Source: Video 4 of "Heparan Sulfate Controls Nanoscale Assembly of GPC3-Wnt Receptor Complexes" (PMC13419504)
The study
The authors use confocal imaging, photobleaching recovery, single-molecule tracking and MINFLUX nanoscopy to study how glypican-3 (GPC3), a membrane-anchored heparan sulfate proteoglycan, is arranged and moves on cultured liver cancer cells, and how this relates to Wnt3a signalling.

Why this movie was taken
Hep3B-SC22 cells (Hep3B with GPC3 knocked out) were made to express EGFP-GPC3, then stained sparsely with the anti-GPC3 label YP7-ATTO647 (200 pM in the caption; the methods give 12 pM YP7-Fab). The 488 channel reports all EGFP-GPC3 and is used to separate areas by brightness; the 647 channel reports single labelled GPC3 molecules. Both were recorded together on a HILO microscope, single focal plane, 20 ms per frame, 1,200 frames (24 s). The supplied frames look cyan on black; which channel cyan represents, and whether both are displayed, is not stated. The file has 1,200 frames but only about 400 distinct ones. Single panel, scale bar 2 µm, no printed clock.

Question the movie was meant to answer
How do GPC3 molecules behave in areas of the cell surface with high and low GPC3 density?

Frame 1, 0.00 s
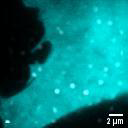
Glypican-3 is held in the outer leaflet of the plasma membrane by a GPI lipid anchor, with its protein core and heparan sulfate chains facing the medium. From other work, the core and chains can bind Wnt and help bring it to Frizzled receptors, so how GPC3 is spread and how fast it moves should affect how often these partners meet. With no transmembrane segment, GPC3 could diffuse freely, but crowding, clustering, partner binding or cortex-linked barriers could slow it. The experiment asks whether single molecules behave differently where GPC3 is dense or sparse.

Here the re-expressed EGFP-GPC3 probably gives the continuous signal that fills the cell out to its edges and into a thin protrusion crossing a concave margin. It is strongest toward the cell's broader interior and weaker toward the concave edge, which may mean more GPC3 per membrane area, or added signal from thicker cell, folds or internal pools. The roughly two dozen compact spots are probably YP7-labelled molecules, found in both dense and sparse areas, though the brightest could be small clusters or vesicles. A few faint spots beyond the cell suggest some probe stuck to glass. Mobility cannot be judged from one frame.

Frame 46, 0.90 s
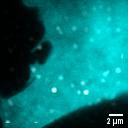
GPC3 shows mixed mobility over this first second. Of the three brightest spots in the cell's lower part, one stays within about 0.1 µm, while another creeps about 0.4 µm. About half of the dimmer spots can be followed throughout. Several end up 0.4-0.6 µm away, as expected of a GPI-anchored protein diffusing slowly in the outer leaflet, while a few in both dense and sparse areas stay within 0.2 µm. Most of the rest are lost within 0.65 s, by bleaching, probe release or escape. The slow molecules may be held by clustering, matrix or glass contact, or endocytic structures; immobility also concentrates their photons, so brightness alone does not prove clustering.

The third bright spot holds position until 0.76 s, then falls within about 0.1 s to a faint remnant at the same place. That abrupt loss fits dye bleaching or probe release better than a fast escape, and the remnant hints at more than one label there. A dimmer spot lingers beside the stationary one without lasting fusion.

The EGFP-GPC3 density pattern persists while individual molecules move or are lost. A density effect on mobility is not yet evident.

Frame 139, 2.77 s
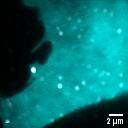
GPC3 shows arrested molecules alongside slow wanderers. The bright creeper zigzags to a net 0.9 µm in 1.9 s. Its net displacement is a little under half its path, which about one random walk in six of this length would match. Slow diffusion of one molecule or a small cluster therefore suffices; a carrier vesicle or cortical flow is possible but not needed. A second spot travels ~1 µm to the lower cell margin by about 2.15 s, then lingers there and dims.

At the corner of the concave margin, a fixed spot brightens by 1.20 s and keeps intensifying, consistent with labelled GPC3 being captured there or a cluster settling into focus. The stationary interior spot falls abruptly to a remnant between about 2.4 and 2.5 s without moving and is gone by 2.65 s, consistent with sequential loss of several labels. Its dimmer neighbour, which drifts slowly, persists and so does not depend on it.

A close pair stays put even in the sparser region, so arrest does not require high surrounding EGFP-GPC3 density, and that density pattern itself remains essentially unchanged.

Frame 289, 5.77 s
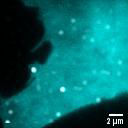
GPC3 brightness proves a poor guide to whether a molecule has left its place. The bright creeper falls to about a third of its brightness between 3.4 and 3.5 s and fades almost to background. A signal is back within about 0.3 µm by 3.85 s, wobbles within roughly half a micrometre, and is at its brightest near 5.77 s. Blinking or partial label loss in one slow cluster fits; prompt capture of another molecule in the same small area would also fit. A dimmer spot seen about 2.4 µm away at 3.77 s is too brief to be called the escaped creeper, and the spot at the lower margin was already there.

One member of a nearby close pair holds place for about 2 s, then shifts toward its partner, to about 0.8 µm, by 5.3-5.5 s without joining it. The streaks at 5.77 s, here and in the dense area, look two-lobed, so closely spaced neighbours may explain them as well as molecules moving during the exposure.

The concave-corner spot persists, as do single spots in both sparse and dense areas, so holding still shows no clear dependence on EGFP-GPC3 density.

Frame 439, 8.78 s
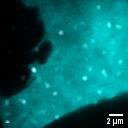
GPC3 molecules share a small patch in the dense area. What looks like one streaked signal is at least two labelled molecules. One keeps to within about 0.3 µm of a single site, while the other moves around it: beside it at first, then clearly separate at 1.0-1.2 µm from 7.7 to 8.2 s, then close enough by 8.3-8.8 s to blur with it into a diagonal streak. One molecule seems held while a neighbour roams and returns, perhaps inside a loose corral bounded by the cortex or through weak, repeated binding. Two spots in the lower cell tongue also wander and double back within roughly 1 µm.

Fully held spots persist in both sparse and dense areas, and the concave-corner spot remains, so local density still does not predict arrest.

The bright interior spot disappears at about 6.0 s in a single step, probably by bleaching or release, and no steady signal returns to its site, so nothing shows that site to be a lasting trap.

A faint spot on the thin protrusion shifts about 0.6 µm outward between 7.28 and 8.78 s while the protrusion keeps its length, so labelled GPC3 moves along its membrane.

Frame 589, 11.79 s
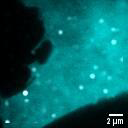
GPC3 molecules pause, wander locally and approach one another. In the lower cell tongue, one spot roams within about 1 µm. At 11.30 s a second appears at the concave margin, about 1.4 µm from it, moves closer and brightens severalfold by 11.78 s. At 11.79 s both are still visible, about 1.1 µm apart, so the very bright spot is a separate arrival and not a fusion product. It could be a multiply labelled cluster or vesicle coming into focus, or a molecule slowing where its photons add up.

In the densest EGFP-GPC3 area, another spot appears abruptly at about 9.0 s, stays within a quarter of a micrometre, and brightens sharply at about 10.6 s. In the sparse area one spot holds throughout, dipping slightly near 10.8 s and then brightening, and another switches on at about 9.4 s and stays as tightly fixed. Density still does not predict arrest, and such brightness changes caution that dimming need not be permanent label loss. The concave-corner spot also fades by 11.79 s without moving.

The protrusion spot moves another half micrometre outward by about 9.5 s, then stays near the tip for about 2 s. The protrusion keeps its length, so GPC3 travelled along it and paused.

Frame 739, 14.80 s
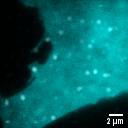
GPC3 molecules come within optical reach of one another, and brief signal loss need not mean a molecule has left. In the lower tongue, the bright spot and the roaming one close from about 1.1 µm to an overlapping, elongated signal by 11.90 s, and from about 12.0 s a single spot remains between their former positions, jittering over roughly 0.5 µm and later about 1 µm. It is only about as bright as one of them had been, so one label was probably lost around the encounter and lasting association cannot be shown. A third, dimmer spot drifts about 1.6 µm away.

In the dense area the long-held spot vanishes in one step at about 12.0 s. In the nearby patch, two molecules sit about 0.7 µm apart from 13.4 s and begin to overlap by 14.8 s. An interior spot falls below detection at 12.8-13.0 s, returns brighter at the same place, then shifts and streaks by 14.80 s: dye blinking or refilling of one site, followed perhaps by release.

The concave-corner spot partly recovers at its old site. The protrusion spot moves roughly 0.7 µm back toward the cell by 12.9 s, then partly outward again, while a second labelled molecule appears at the protrusion's root, so tip residence is not durable. A held sparse-area spot halves in brightness in place at about 14 s.

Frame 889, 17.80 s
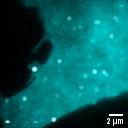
GPC3 molecules in the dense interior now share one site. The two patch signals first overlap as a streak, at 14.8-15.3 s, and then form a single compact spot, brighter than before, that creeps a few tenths of a micrometre back to the earlier held site and stays there until about 17.5 s, when its shape becomes uneven again. Co-confinement in one small patch or a transient complex would fit, but sharing a spot narrower than the optical resolution does not prove binding, and loss of one label would look similar. GPI-anchored proteins are known to form transient homodimers lasting about 0.2 s [PMC5691105]; this overlap lasts about ten times longer. A neighbouring spot vanishes by 14.9 s and, apart from single flickers, stays dark until a signal returns at that site at about 17.7 s, through dye recovery or a second molecule reaching the same place.

The sparse area also holds molecules: one spot persists throughout, while another stays put until about 16.1 s and is then lost. Beside the concave indentation, a spot wanders in steps of 0.2-0.5 µm, netting only about 0.8 µm.

The concave-corner spot brightens in place, as if labelled GPC3 or a vesicle were accumulating or settling into focus. The lower-margin spot repeatedly dims and recovers meanwhile, so a field-wide focus change is unlikely to explain both.

The protrusion persists but loses its labelled spots by about 16 s, through bleaching, release or escape.

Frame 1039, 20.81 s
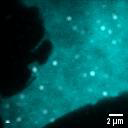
GPC3 molecules that shared a site in the dense interior separate again. From 17.9 s the patch resolves at times into two spots about 0.7 µm apart, one held within about 0.2 µm of the earlier site and the other moving beside it. The held spot flickers, so that at 19.31 s only its partner shows. It is bright again at 19.5-19.8 s and is lost in one step at about 20.25 s, while the partner remains nearby for another half second. The site was therefore not emptied and refilled by one travelling molecule; two neighbours and dye flicker account for it. The brighter neighbouring spot creeps only about 0.4 µm in 3 s, and a dimmer one nearby flickers while staying local.

Beside the concave indentation, the wanderer moves about 1 µm to the indentation's edge by 18.8 s, then ranges over about 0.7 µm there, roaming less widely. Another spot near the lower margin shifts about half a micrometre and settles from about 19.4 s. Edge membrane may favour arrest, though two cases are few.

The sparse-area spot persists among changing neighbours until the last moments, and dense-area spots also reshuffle, so mobile and held molecules coexist at both densities. The concave-corner spot dims, recovers and weakens again, arguing against the steady accumulation I suggested.

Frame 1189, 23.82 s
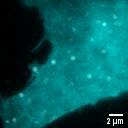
GPC3 ends the movie still mixing held, confined and roaming molecules at both densities. Beside the concave indentation, the signal moves about 0.6 µm from the edge by 22.3 s and returns by 23.8 s. The lower-margin spot, settled since about 19.4 s, stays bright until about 22.0 s and then drops to a faint, intermittent signal at the same place, as expected of bleaching or blinking. Together these weaken my suggestion that edge membrane favours arrest.

The brightest interior spot is lost in place at about 21.4 s and does not return. Its dimmer neighbour, about 0.9 µm away, fades at the same time, stays detectable, and brightens again by 22.3 s within about 0.5 µm of the lost spot's site, so this is a surviving molecule and not a reappearance. Another molecule roams within roughly 1 µm nearby, consistent with a loose corral. The sparse-area spot that had been fixed for over 11 s also disappears as the interval opens, as a bleached or released label would.

In the dense area, one spot holds throughout while its neighbour shifts about 0.6 µm; the concave-corner spot also stays put.

The EGFP-GPC3 pattern barely changes as individual molecules reshuffle. Density therefore does not by itself dictate arrest here, but a modest effect on diffusion would need complete tracks.

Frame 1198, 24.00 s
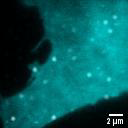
GPC3 molecules can now be followed over steps of about 40-60 ms, and small jitter dominates over long jumps. The signal beside the concave indentation shifts about 0.4 µm over 0.18 s and a dense-area spot nearly as far. These are among the faster movers. Across the movie the typical tracked molecule spreads at only about 0.03 µm² per second over 0.1-0.2 s, against medians of 0.1-0.6 µm² per second reported, over shorter intervals, for two other GPI-anchored proteins [PMC5691105]. Much of the labelled GPC3 is thus slowed or confined, although very fast molecules would be missed. The concave-corner spot stays put, so held and mobile molecules still coexist.

In the tongue, a faint signal becomes a bright, elongated spot at 23.94 s and a compact, dimmer one by 23.98 s, fitting motion during exposure or two overlapping molecules. Spots brighten at two places on the lower margin from 23.88 s and remain through the last frame; one is the site that had dimmed at about 22 s, so recovery of a dark label or capture of another molecule are both possible. In these 0.2 s nothing can be called newly trapped.

The EGFP-GPC3 pattern is unchanged, although its signal has faded by about a quarter over the movie, probably by bleaching, so the movie closes without an obvious density rule for mobility.

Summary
GPC3 is held to the outer leaflet by a GPI anchor, so it can move within the membrane and be slowed by clustering, binding partners or cortex-linked barriers. The labelled molecules were mixed throughout. Some stayed within about 0.1-0.3 µm for many seconds: one sparse-area spot from 2.0 to 16.1 s, another from 9.4 to 20.8 s, a dense-area spot from 9.0 to 12.0 s, and the concave-corner spot from about 0.6 s to the end. Others wandered over 1-2 µm, including one interior molecule followed for 23 s within about 1.7 µm. Many spots dimmed, brightened or vanished in place, as expected of blinking, bleaching or several labels in one spot.

In a dense-area patch two labelled molecules repeatedly approached and separated (5.8-8.8 s), overlapped as one spot (about 15.3-17.5 s), then parted again before one was lost at about 20.25 s. The ideas that molecules collect at the cell edge or protrusion tip were not sustained. The EGFP-GPC3 pattern persisted, while its overall signal fell by about a quarter, probably by bleaching.

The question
The movie answers partly. Held and mobile molecules coexist in both areas, so high density is not required for arrest and does not stop all movement. Following all labelled spots gives a weak hint that movement is slower where EGFP-GPC3 is denser: median diffusion is about 0.05 µm² per second in the sparser parts and 0.02-0.03 in the denser parts. The ranges overlap widely, the trend becomes marginal when tracks near the cell margin are left out, and fast or faint molecules are easier to lose. It comes from one cell.

Labelled spots are nearly as frequent per area in sparse parts (about 0.09 per µm²) as in dense parts (about 0.10), although EGFP brightness differs about 1.7-fold. Some of the brightness may therefore reflect cell thickness or internal GPC3, or labels may be harder to see over the brighter membrane. A surface-only EGFP measure and many cells would be needed.

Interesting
1. Two GPC3 molecules shared a patch, overlapped for about 2 s and separated. This could be transient association, a shared corral or chance crowding. Confidence is good that there were two signals and low that they bound. Two-colour labelling of GPC3, or trimming heparan sulfate with heparinase, would test it.

2. Certain sites stay occupied. The concave-corner spot stays put while its brightness rises and falls, and a dim, fixed EGFP-rich point near the dense area's edge lasts the whole movie without the flicker of single labels. These could be adhesions, endocytic structures or matrix contacts. I am fairly sure of the fixed sites, but unsure what they are or whether one molecule stays. Imaging with clathrin or paxillin markers would test this.

3. Labelled GPC3 moved outward along the thin protrusion by about a micrometre in total (7.3-9.5 s), paused near the tip for about 2 s, then moved back about 0.7 µm by 12.9 s. The protrusion kept its length, so the label itself travelled. GPC3 might meet Wnt there. Confidence is good for movement, low for function. Imaging labelled Wnt3a would test it.

